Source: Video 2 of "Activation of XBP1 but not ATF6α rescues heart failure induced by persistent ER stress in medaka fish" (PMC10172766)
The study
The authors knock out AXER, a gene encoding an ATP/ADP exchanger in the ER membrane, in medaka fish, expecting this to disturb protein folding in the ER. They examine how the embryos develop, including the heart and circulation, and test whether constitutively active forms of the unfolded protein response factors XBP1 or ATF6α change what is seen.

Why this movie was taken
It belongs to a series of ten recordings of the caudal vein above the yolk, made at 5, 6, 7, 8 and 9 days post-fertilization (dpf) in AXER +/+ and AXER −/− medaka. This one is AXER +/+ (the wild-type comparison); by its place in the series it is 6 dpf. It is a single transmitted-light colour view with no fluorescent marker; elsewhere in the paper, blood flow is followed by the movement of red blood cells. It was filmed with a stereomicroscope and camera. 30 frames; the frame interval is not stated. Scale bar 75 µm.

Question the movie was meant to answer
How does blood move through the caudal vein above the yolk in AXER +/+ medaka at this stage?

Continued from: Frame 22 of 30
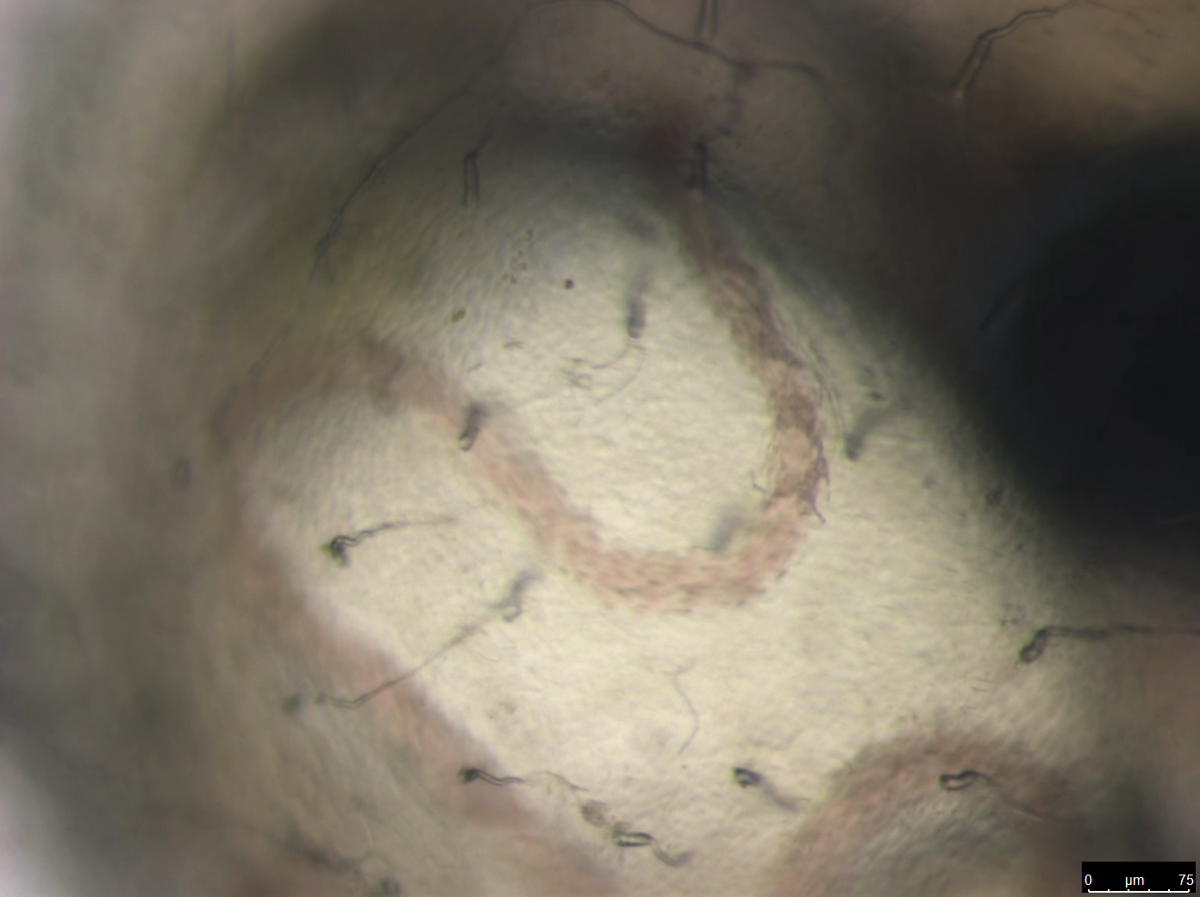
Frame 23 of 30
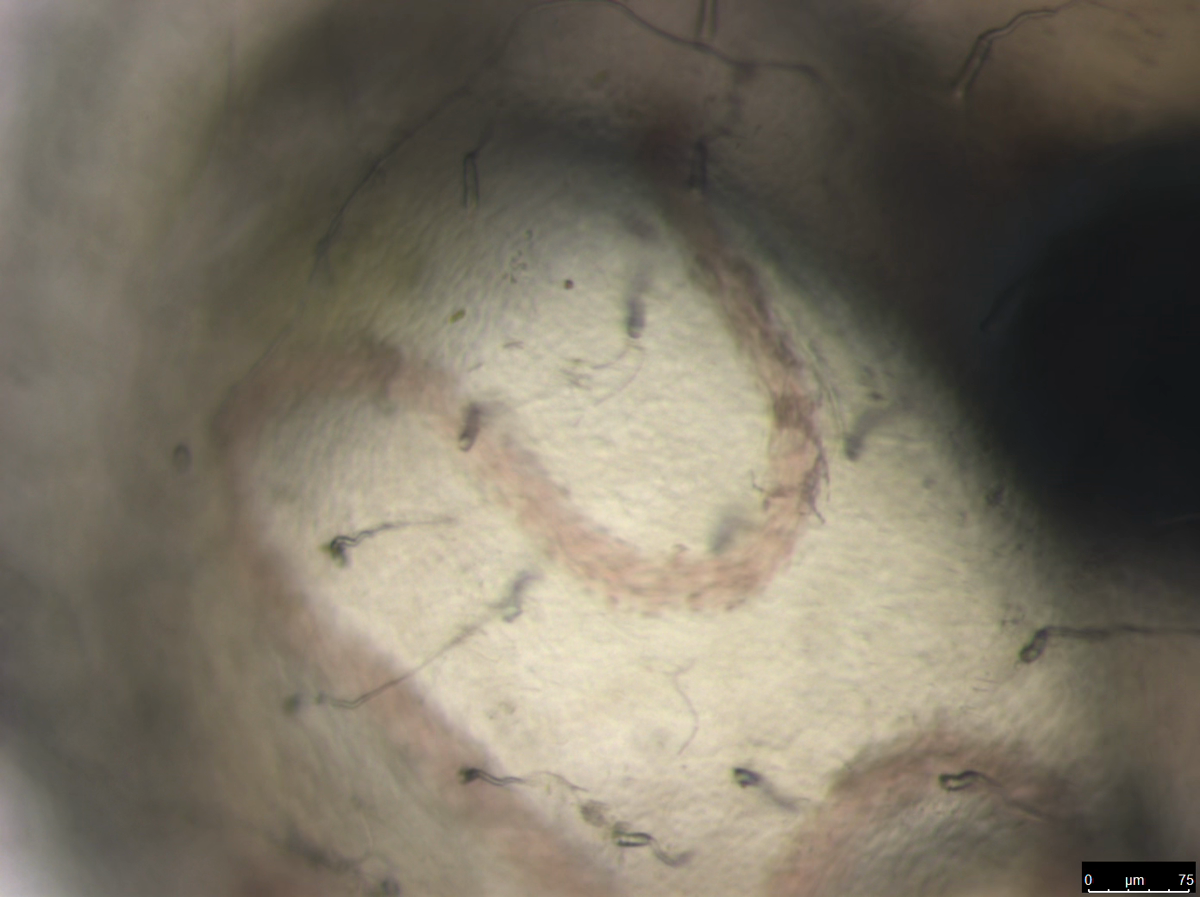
Red cells are probably travelling faster again through the open vein: around the bottom of the bend, many of the short flecks of frame 22 have drawn out into smoother streaks along the curve, and the limb nearest the eye has smoothed more clearly still, while sharp flecks remain mainly near the outer margin of the bend. The cell pattern advances about 43 µm downstream, further than in the previous interval. Cells near a vessel wall generally move more slowly than those in mid-stream, which could explain the sharp flecks at the margin, though packing and orientation could too.

The blood-filled space below the eye is now at its palest, so the quickening begins around the point where it is emptiest. At the same point in the previous cycle, frame 19, flecks were still distinct in the bend, so the link between texture and beat is only approximate.

Looser packing in the limb nearest the eye exposes dark arms above and below the pale patch, with a fine branch reaching the inner side. Their fixed positions favour a pigment cell spanning the vein.

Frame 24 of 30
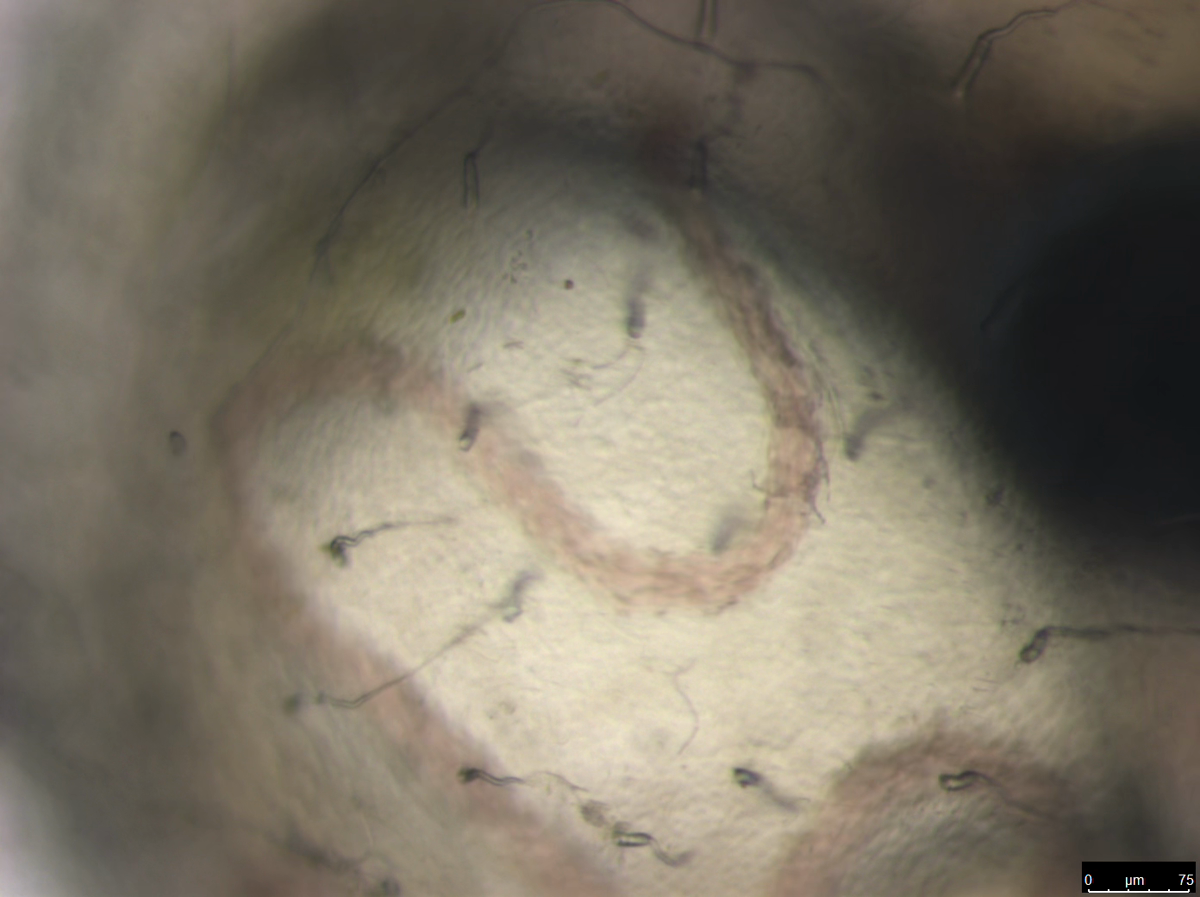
Red cells are probably at or near the fast phase of their cycle through the open vein: their pattern moves about 50 µm downstream, one of the longer steps. Streaks along the bottom of the bend have become longer and smoother than at frame 23, and cells in the limb nearest the eye are also drawn into lines along the vessel, while the pigment-cell arms stay sharp. Streaks were also prominent at frames 12, 16 and 20, so vein texture follows the same four-frame cycle as the blood-filled space below the eye.

That space, palest at frame 23, has begun to redden, so quick venous flow coincides with refilling rather than coming before it. Atrial relaxation drawing blood in would explain this, but alignment of the cells could lengthen the streaks too.

A few short, dark flecks persist at the outer margin of the bend, consistent with slower travel beside the wall. Streaked cells cross the pale patch and soften its contrast, as expected for blood passing beneath a window in the pigment cell.

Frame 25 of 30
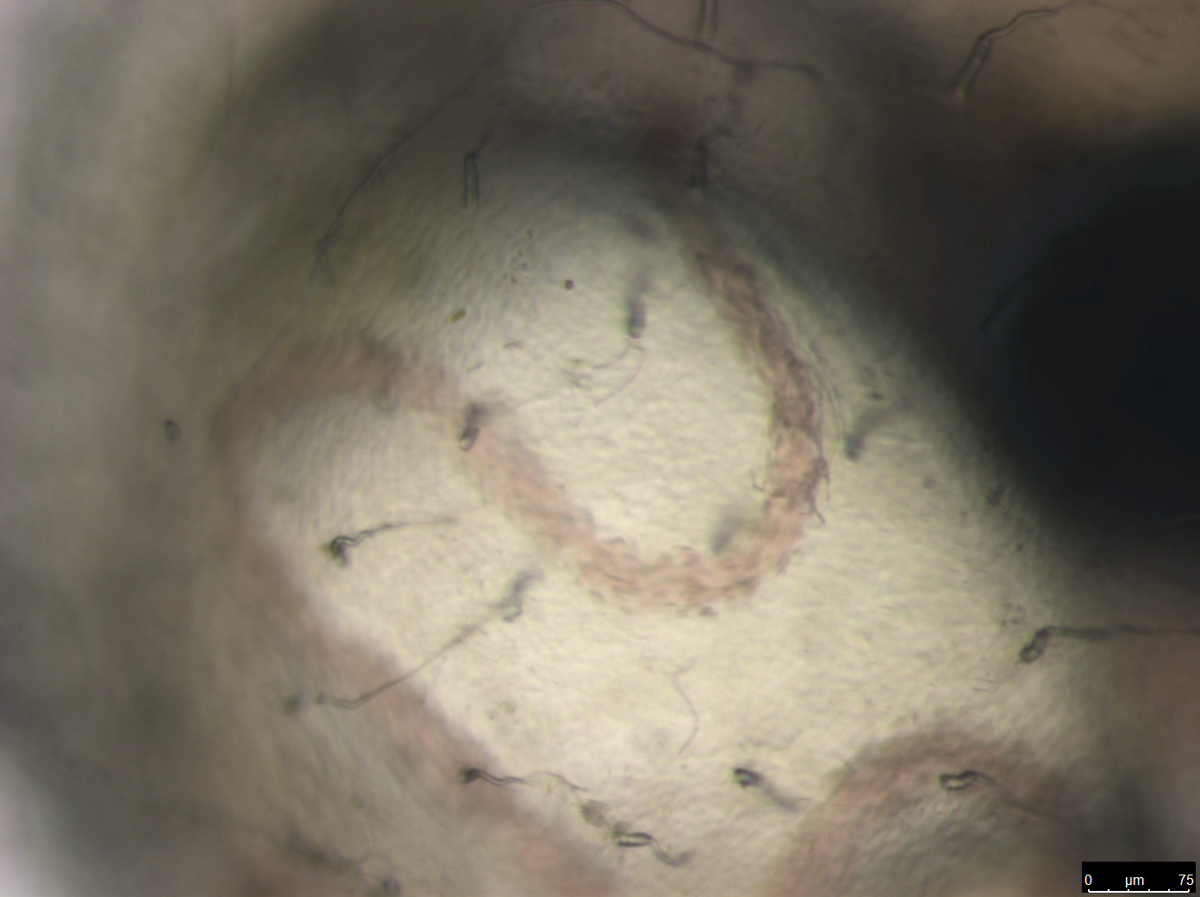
The blood-filled space below the eye is full again, four frames after the last time: its reddish area is deeper and spreads toward the chorionic villus, while the villus stays put. Full states every fourth frame from frame 1 to frame 25 make chance an unlikely explanation and favour a steady heartbeat, though beats missed between frames would still hide its rate. An atrium or its inflow fits best with blood arriving from the vein; a pulsing vein remains possible.

In the curved vein, red cells covered about 46 µm downstream while the space filled, and the long streaks of frame 24 have broken into a lumpier, ragged-edged column, repeating the step from frame 20 to frame 21. Venous flow therefore probably stays quick during filling and slows as the space nears fullness, as expected when a filled chamber stops drawing blood in, although looser packing or cells turning across the stream could contribute. Red cells still occupy the whole bend, so this is a brief change within continuous perfusion rather than an obstruction.

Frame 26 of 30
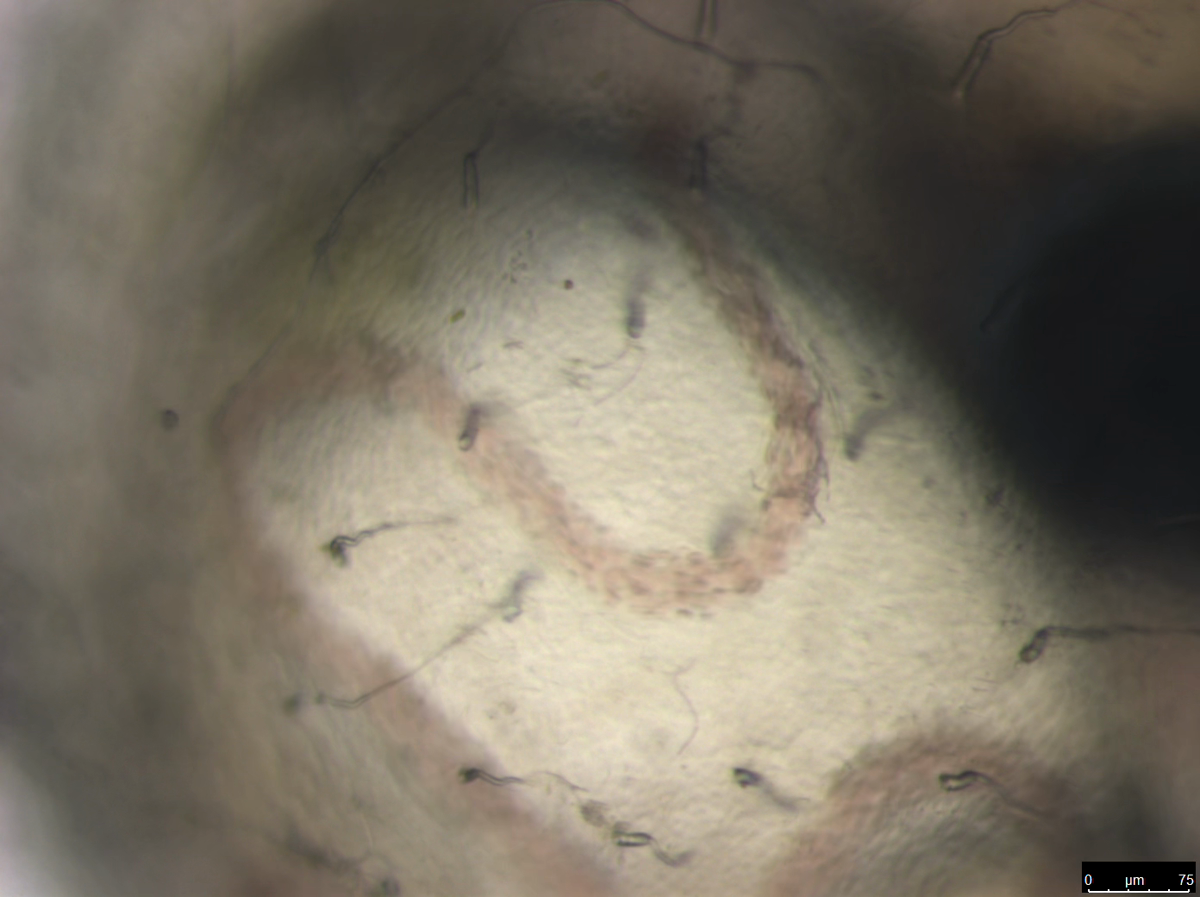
The blood-filled space below the eye empties again on schedule: its reddish area is paler and browner one frame after filling, as at frames 14, 18 and 22, while the chorionic villus beside it has not moved. This repeat adds support for a heartbeat-driven cycle, but does not separate an atrium from a pulsing vein.

Red cells around the bottom of the bend have gone from a lumpy, ragged-edged column to short, distinct flecks along the curve, matching frames 18 and 22, and their pattern advances about 40 µm, less than in the two refilling intervals before. Venous flow is therefore probably slowest around and just after fullness, perhaps because a contracting atrium briefly accepts less blood. Cells beside the pale patch show fine lines as well as flecks, as part of this limb did at frame 22; blood in one unbranched stretch should slow together, so these lines more likely reflect cells lying side by side along the vessel than faster flow there. The vein stays filled.

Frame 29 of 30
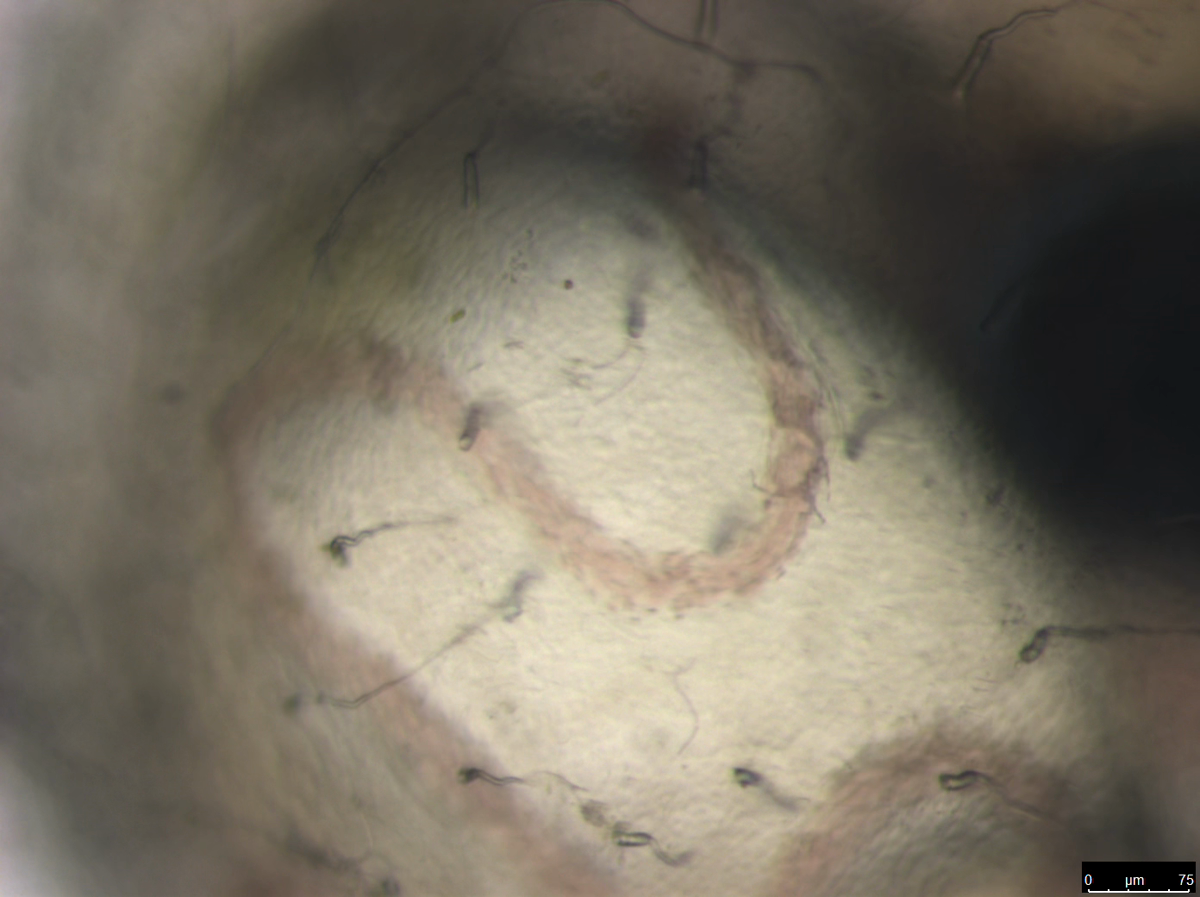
The blood-filled space below the eye fills on the same schedule: it is palest at frame 27, slightly deeper at frame 28, then clearly redder at frame 29, beside an unmoved chorionic villus. Full states every fourth frame since frame 1 make a steady heartbeat the most likely driver, whether the space is an atrium, its inflow or a pulsing vein.

In the curved vein, the distinct flecks of frame 26 soften by frame 27, form smooth streaks at frame 28 and become somewhat lumpier at frame 29, again placing faster flow while the space refills. Cells advance about 40 to 47 µm downstream in each interval.

The upper limb nearest the eye holds a full column at frames 26 and 27, then a thinner, paler stretch appears at frame 28 and lies further along at frame 29. It moves with the flow, so it is probably a run of loosely packed cells; thin and full columns have come at various points of the beat, so random packing explains them best. This wild-type vein thus stays perfused throughout, with mildly pulsatile flow toward the space below the eye.

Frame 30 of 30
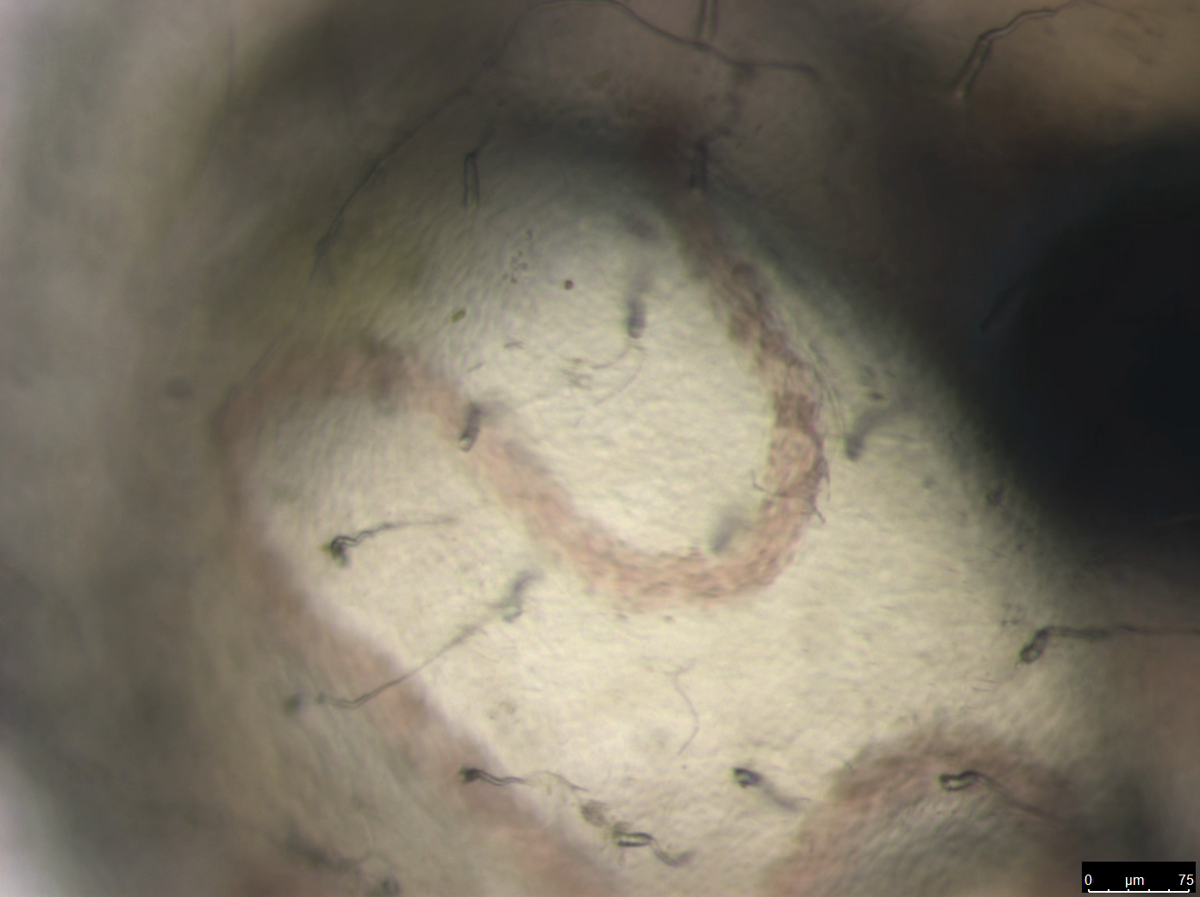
The blood-filled space below the eye empties once more on schedule: its reddish area turns paler and browner one frame after filling, as at frames 14, 18, 22 and 26, while the chorionic villus beside it stays put. The last interval therefore repeats the same step from full to emptying, most simply explained by a steady heartbeat in an atrium or its inflow, though a pulsing vein is not excluded.

Red cells in the uppermost limb nearest the eye are denser and more distinctly flecked than at frame 29, as the pale stretch there moves on downstream. Around the bottom of the bend, the lumpy column is now more even, with short flecks along the curve as in earlier emptying frames. The cell pattern nevertheless advanced about 48 µm, no less than usual, so single intervals vary and the slower phase shows only across many beats.

The movie's answer is that this wild-type vein stays open and continuously perfused. Blood runs one way, from the limb nearest the eye around the bend and on toward the space below the eye, mildly quicker while that space refills, with no reversal, stasis or clot. Speed and heart rate in real time remain unresolved.

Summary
In this wild-type medaka embryo, an endothelial vein carries blood across the yolk, and haemoglobin makes its red cells visible without a label. Blood runs one way throughout (frames 1–30): from the limb nearest the eye, around the bend, along the limb leading away, and through the last visible loop toward a blood-filled space below the eye. The red-cell pattern advances about 43 µm along the vein per frame, while the vessel's course stays fixed. Cell packing varies: a paler gap at the bend in frame 11 had cleared by frame 12, probably plasma carried with the stream. The space below the eye is full at frames 1, 5, 9, 13, 17, 21, 25 and 29, paler one frame later, and palest two frames after filling. A heartbeat most likely drives this four-frame cycle, in an atrium or its inflow. On average, red cells advance about 20% further per frame in the two intervals when the space refills (about 46 µm) than when it first empties (about 38 µm), and they look more smeared in frames such as 12, 16, 20, 24 and 28. Without a frame interval, these times cannot be given in seconds.

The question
The movie answers this well. Blood moves through an open, continuously filled vein as a crowded, uneven stream of red cells, in one direction toward the heart region, without reversal, stasis, clot or narrowing. Flow is nearly steady with a mild beat-linked pulse: displacement and cell texture agree on this, though single intervals vary and the pulse is weaker and less certain further along the vein. Real speed needs the frame interval. If each four-frame cycle is one beat, blood covers about 170 µm per beat; at the 163 beats per minute reported for medaka embryos at 28 °C [PMC7005164], that would be about 0.45 mm/s. One wild-type embryo also cannot show what AXER does; that needs the matched knockouts.

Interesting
1. The space below the eye fills every four frames and lies where the vein's blood is heading, so it is probably the atrium or its inflow. I am confident of the rhythm, less so of its identity, since the connection is hidden, and beats may fall between frames. A strip of tissue beside it darkens, without reddening, while the space is emptying or pale, and could be a moving heart wall. Timed high-speed imaging with a labelled heart would test this.

2. Red cells move quickest while the space refills, perhaps because a relaxing atrium draws in venous blood, and slowest as it starts to empty. Confidence is moderate for the timing and low for the cause. Tracking labelled red cells alongside heart-wall motion would test this.

3. A pale patch framed by fixed dark arms sits on the vein, and blood streams past it. I read it as a window between pigment-cell arms, but it could be the cell's own pigment-poor centre over the nucleus. A pigment cell is likely; the patch's nature is uncertain. Membrane, nuclear and endothelial labels would separate these, and removing pigment cells would test whether they affect the vein.

